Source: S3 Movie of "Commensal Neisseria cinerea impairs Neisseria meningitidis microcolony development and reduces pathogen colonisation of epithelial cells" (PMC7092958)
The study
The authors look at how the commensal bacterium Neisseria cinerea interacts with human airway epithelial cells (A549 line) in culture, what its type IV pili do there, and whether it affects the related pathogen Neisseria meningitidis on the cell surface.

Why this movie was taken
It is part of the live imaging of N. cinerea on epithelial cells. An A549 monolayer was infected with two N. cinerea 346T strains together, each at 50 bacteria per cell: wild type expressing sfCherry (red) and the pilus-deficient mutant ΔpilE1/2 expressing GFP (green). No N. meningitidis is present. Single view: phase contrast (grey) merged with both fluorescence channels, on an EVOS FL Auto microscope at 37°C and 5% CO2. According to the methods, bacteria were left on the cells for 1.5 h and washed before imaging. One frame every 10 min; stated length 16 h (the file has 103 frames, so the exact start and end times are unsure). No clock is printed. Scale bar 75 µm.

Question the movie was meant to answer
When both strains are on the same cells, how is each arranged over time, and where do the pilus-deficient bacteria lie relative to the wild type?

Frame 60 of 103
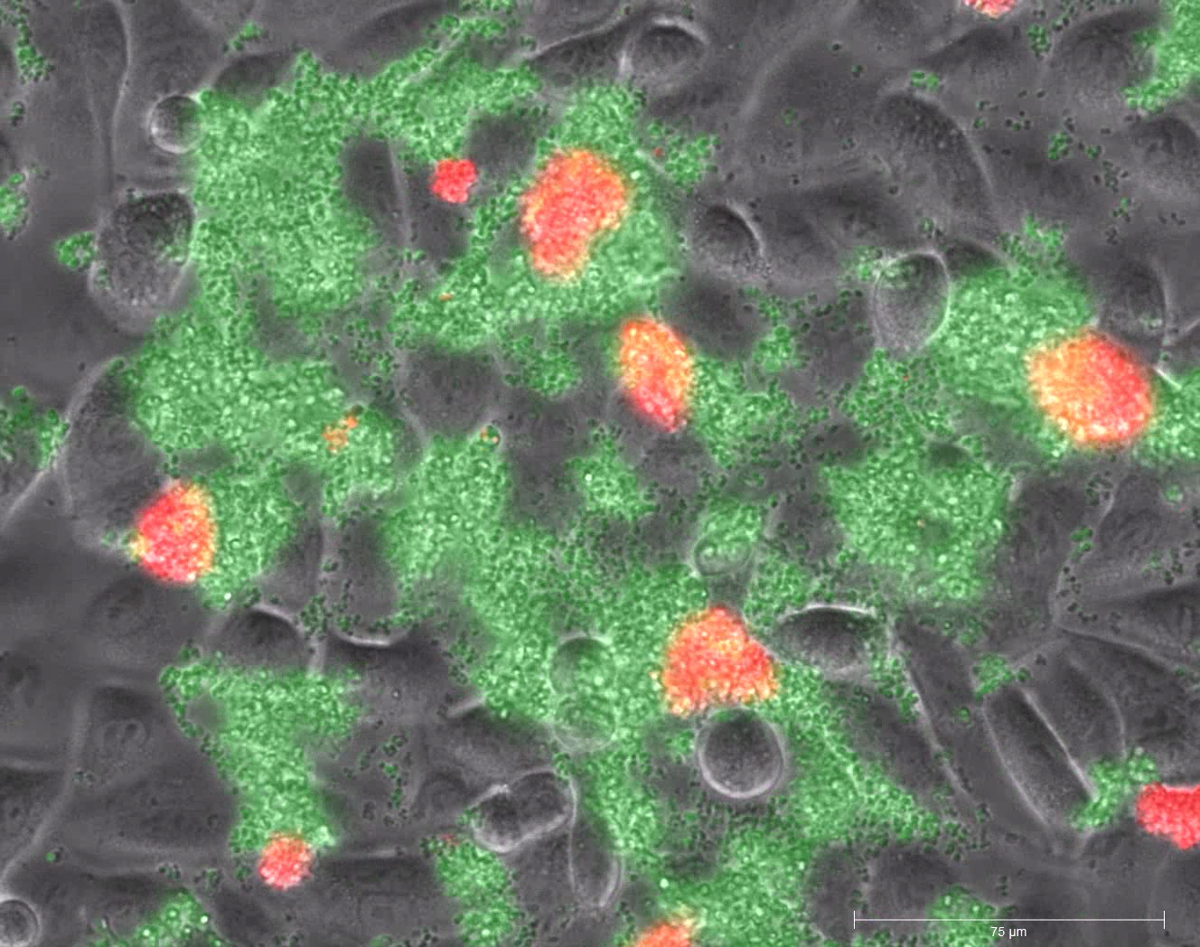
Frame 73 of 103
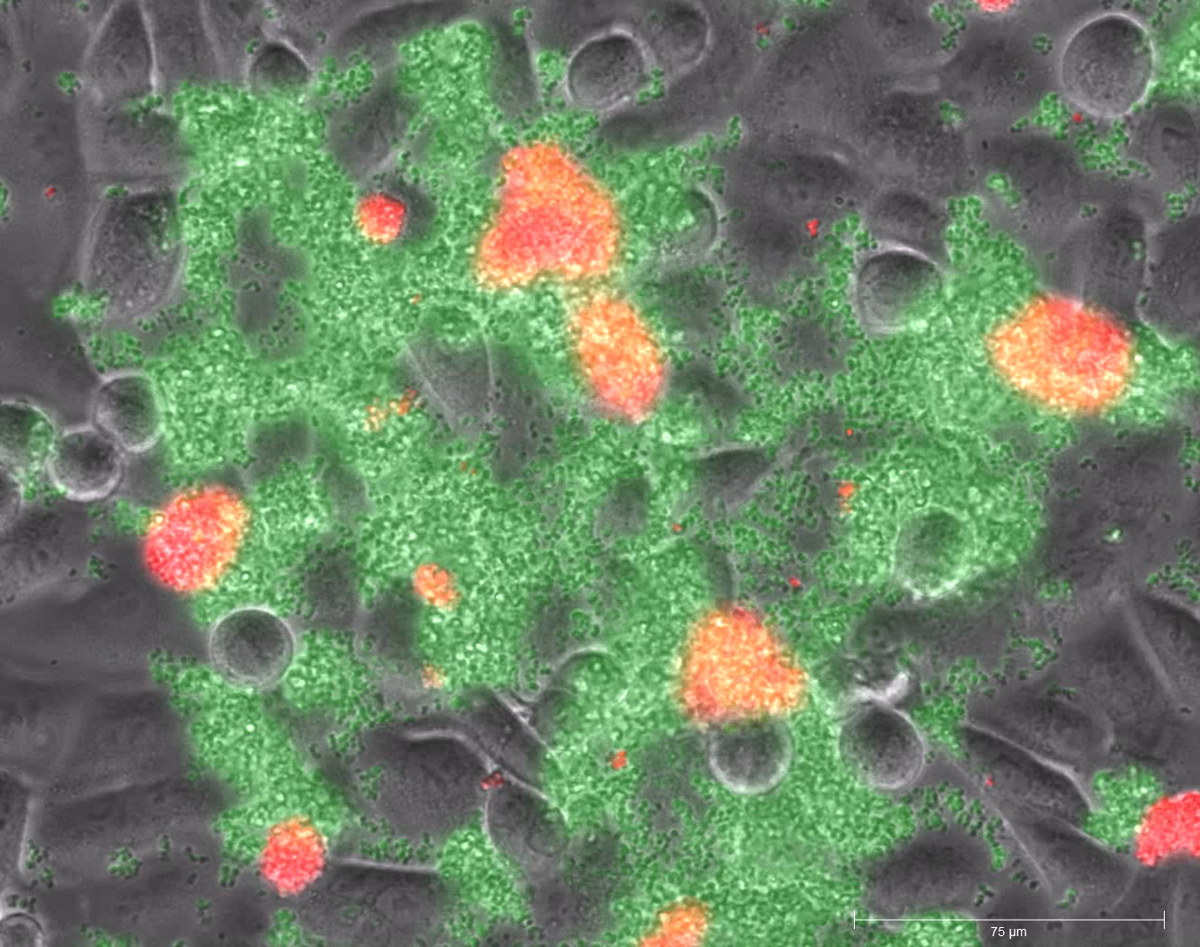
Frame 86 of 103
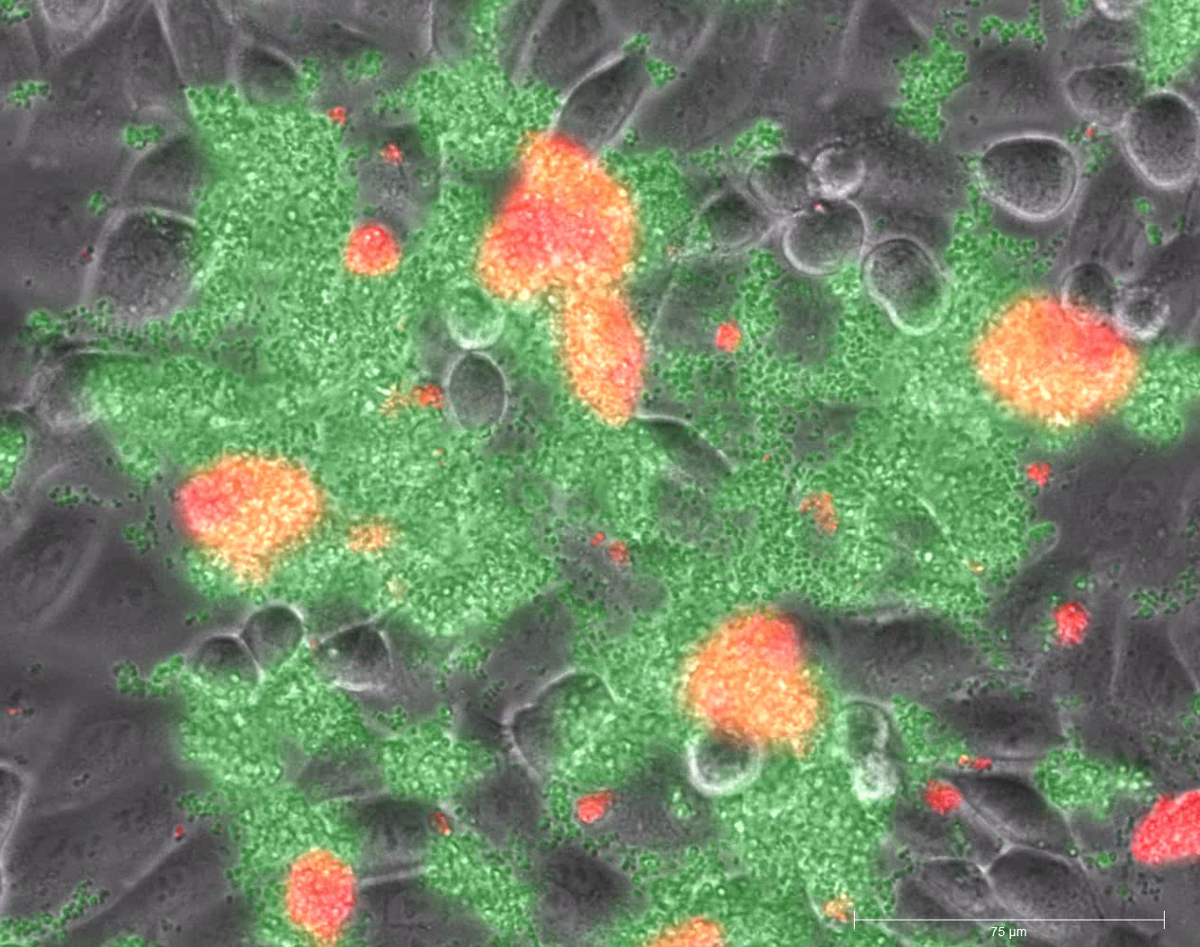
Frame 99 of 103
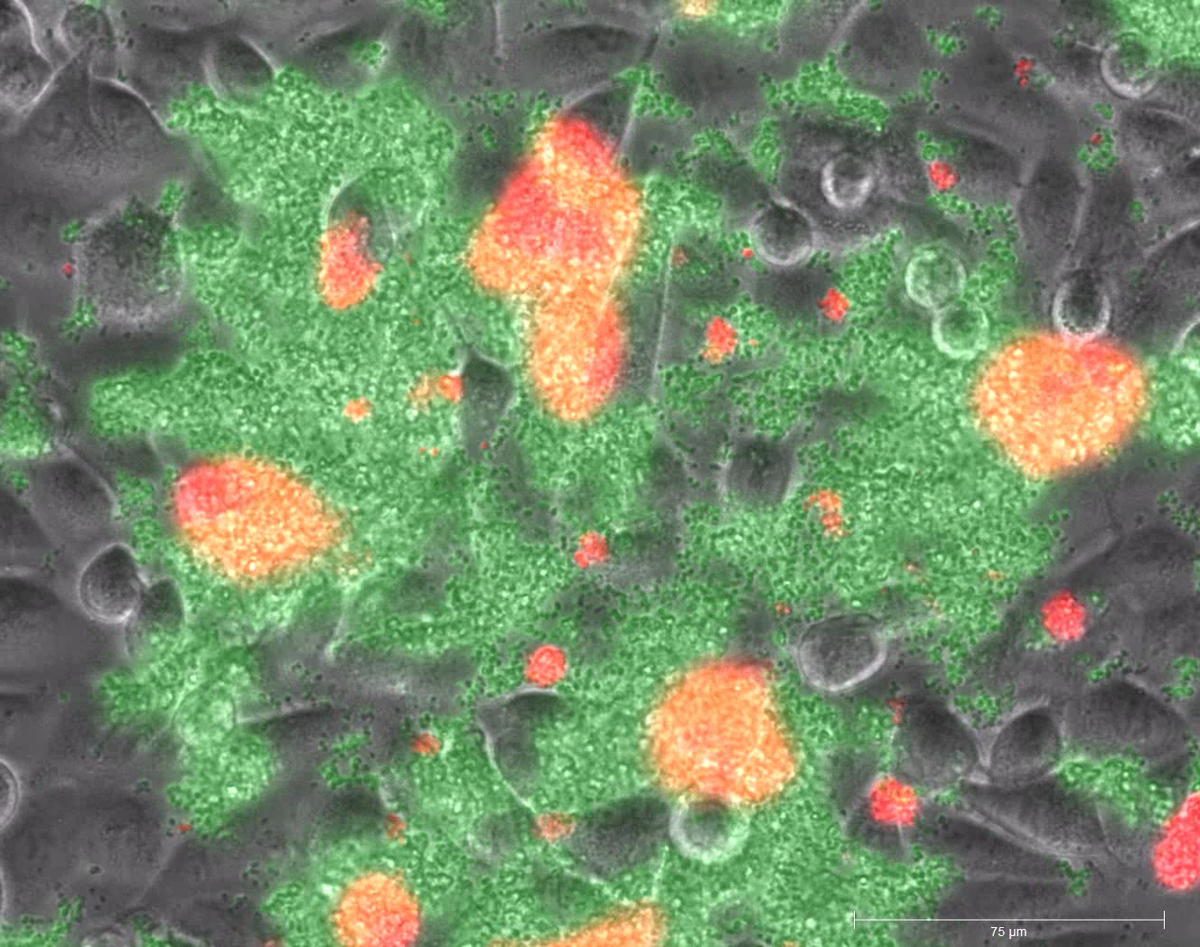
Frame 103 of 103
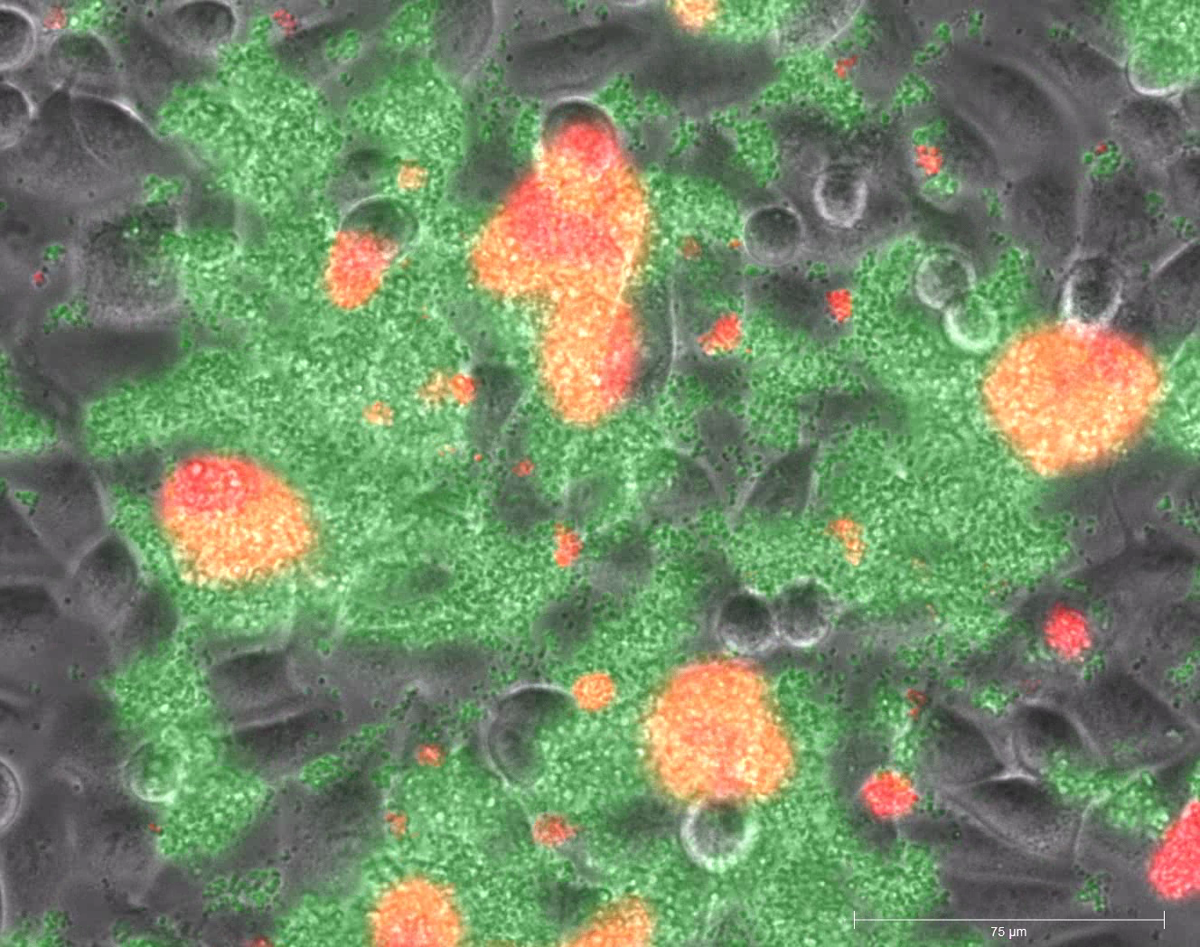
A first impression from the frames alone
GFP overlap on a wild-type core appears and retreats as the core moves on and off the mat, leaving a sharp GFP-free disc. Seen: as the left core moves onto the mat, GFP overlap covers most of it, leaving a rounded, sharply edged GFP-free patch at frames 88-97. The patch enlarges by frames 99-103 as the core draws back. GFP-free strips on the upper pair also lie where dark, bare host cells border the aggregate. Inference: overlap largely maps the mutants beneath or above the core, and the GFP-free patch may be the imprint of a bare or bulging host cell. If so, wild-type aggregates ride over the mutant layer and the apparent late mixing is mostly stacking. Exclusion inside the core would then be stronger than the merged image suggests.

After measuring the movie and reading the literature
Late mixing may be layers, not blending
In three of five clumps, yellow areas that look like mixing mostly lie where a lawn of pilus-less bacteria was already present, and one clump has a pure red disc inside the outline of a host cell, so the overlap may be stacking, but the film cannot show depth.

This single-plane movie cannot show depth, and the test meant to separate stacking from mixing failed its control, with four of five clumps pointing away from stacking. What follows is a likely reading, not a demonstration.

Late in the co-infection the wild-type clumps turn from red to orange, as if pilus-less mutants were mixing in. The left clump nearly doubled in area between frames 79 and 94, partly by joining with smaller pieces, and moved onto the mutant lawn. Its GFP-free share fell from 0.65 to about 0.12 and recovered to 0.29 as it drew back. The remaining patch kept nearly the same x position while the clump moved 67 px and partly returned, though it crept upward. Its edge is no sharper than ordinary lawn edges, and clipped GFP allows only presence or absence to be read.

Newly covered ground under the left clump was almost all lawn beforehand: 31,387 of 31,817 pixel-events. In three of five clumps, 81-90% of the overlap at frames 91 and 103 was former lawn, but about 69-85% of all covered ground was too; the more telling contrast is green on 0.83-0.99 of former lawn and 0.30-0.74 of bare ground. Engulfing the lawn would leave the same history, so layering is inferred.

The clearest host-cell imprint is one event. At frames 101-103 a host cell rounds up at the tip of the upper clump and a pure-red disc lies inside its outline, while GFP-free red there doubles. The lower-middle clump gives a weaker example. Under the left disc no outline is visible.

Several measurements go against a simple ride over the lawn. The lower-middle clump turns green equally on lawn and bare ground, and the lower-left shows only a weak contrast. Red that stays put also gains green, up to 0.72 per 30 minutes. Edge matching is weak for the upper clump before frame 89 and for two others at the end. Mutants creeping beneath or above would explain these; so would real mixing. Bleed-through is excluded; glow is unlikely to suffice.

The source states that mutants remain peripheral and do not form mixed microcolonies, and Fig 4D shows this without analysing overlap. Sorting to colony edges on agar is known for N. cinerea. What is left as new is modest: a caution against reading orange as mixing, to be settled by confocal sections.

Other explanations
1) True mixing or engulfment of lawn into the aggregate (about 30%). For: core-frame pattern in 4 of 5 cores, GFP gain under stationary red. Against: the upper disc matches a host cell; newly overlapped ground was mostly lawn, although engulfment predicts that too. 2) Mutants growing or creeping under or over stationary cores (about 55% as a contributor, not exclusive; likely main route in lower-middle). For: equal gain on lawn and bare ground. Against: in left, upper and right, bare ground gains less. 3) Glow or scattering plus clipped display as main cause (about 10%). For: GFP is clipped and edges hazy. Against: in open ground GFP falls to 14-16 by 6-10 px and about 0-2 beyond 21 px, but is 62 at 50-65 px depth in the left core at frames 92 and 98. Scattering within a thick clump was not tested. 4) Thick red centre blocking GFP, giving false GFP-free zones (about 15% for the upper centre, where GFP-positive share is 0.06-0.08 at 65 px depth in frames 92 and 103); untested. It does not fit the off-centre left patch or the tip disc. 5) Red leaking into green (under 3%): S1 red pixels have G-B median -6, 95th percentile 0. 6) Stage drift: up to about 9.5 px per frame in y; corrected before history tests.

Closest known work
Nearest opened: PMC7092958 (source, opened): same movie, same exclusion to the periphery; vertical overlap not treated. PMC8263058 (opened at matching passages): non-piliated N. cinerea of the same background segregates to the expanding edge of mixed colonies on solid medium; same sorting by pili, but lateral and without host cells. It cites Oldewurtel 2015 and Zollner 2017 for this sorting (not opened). Left as new: only the reading that orange overlap on epithelium is largely stacked layers and that a host cell can leave a mutant-free window in it. PMC8132470, PMC11813099 and PMC4565587 were seen as search results only.

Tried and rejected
Ground-frame v core-frame correlation: in the main movie only the left core favoured the ground at 6 frames (16 of 27 pairs), and at 3 frames it was a tie (0.85 v 0.84); the other four favoured the core at both lags. In S5, where mixed colonies should carry GFP, it mostly favoured the ground, so the control failed; S6 also favoured the ground. It is not used as support, and its adverse result is reported. Unusually sharp patch edge: rejected. Bleed-through: rejected. Open-ground glow as sole cause: rejected. Phase under the left core showed no host outline. A check gave no output and was rerun. Not run: depth-matched history control, attenuation test.

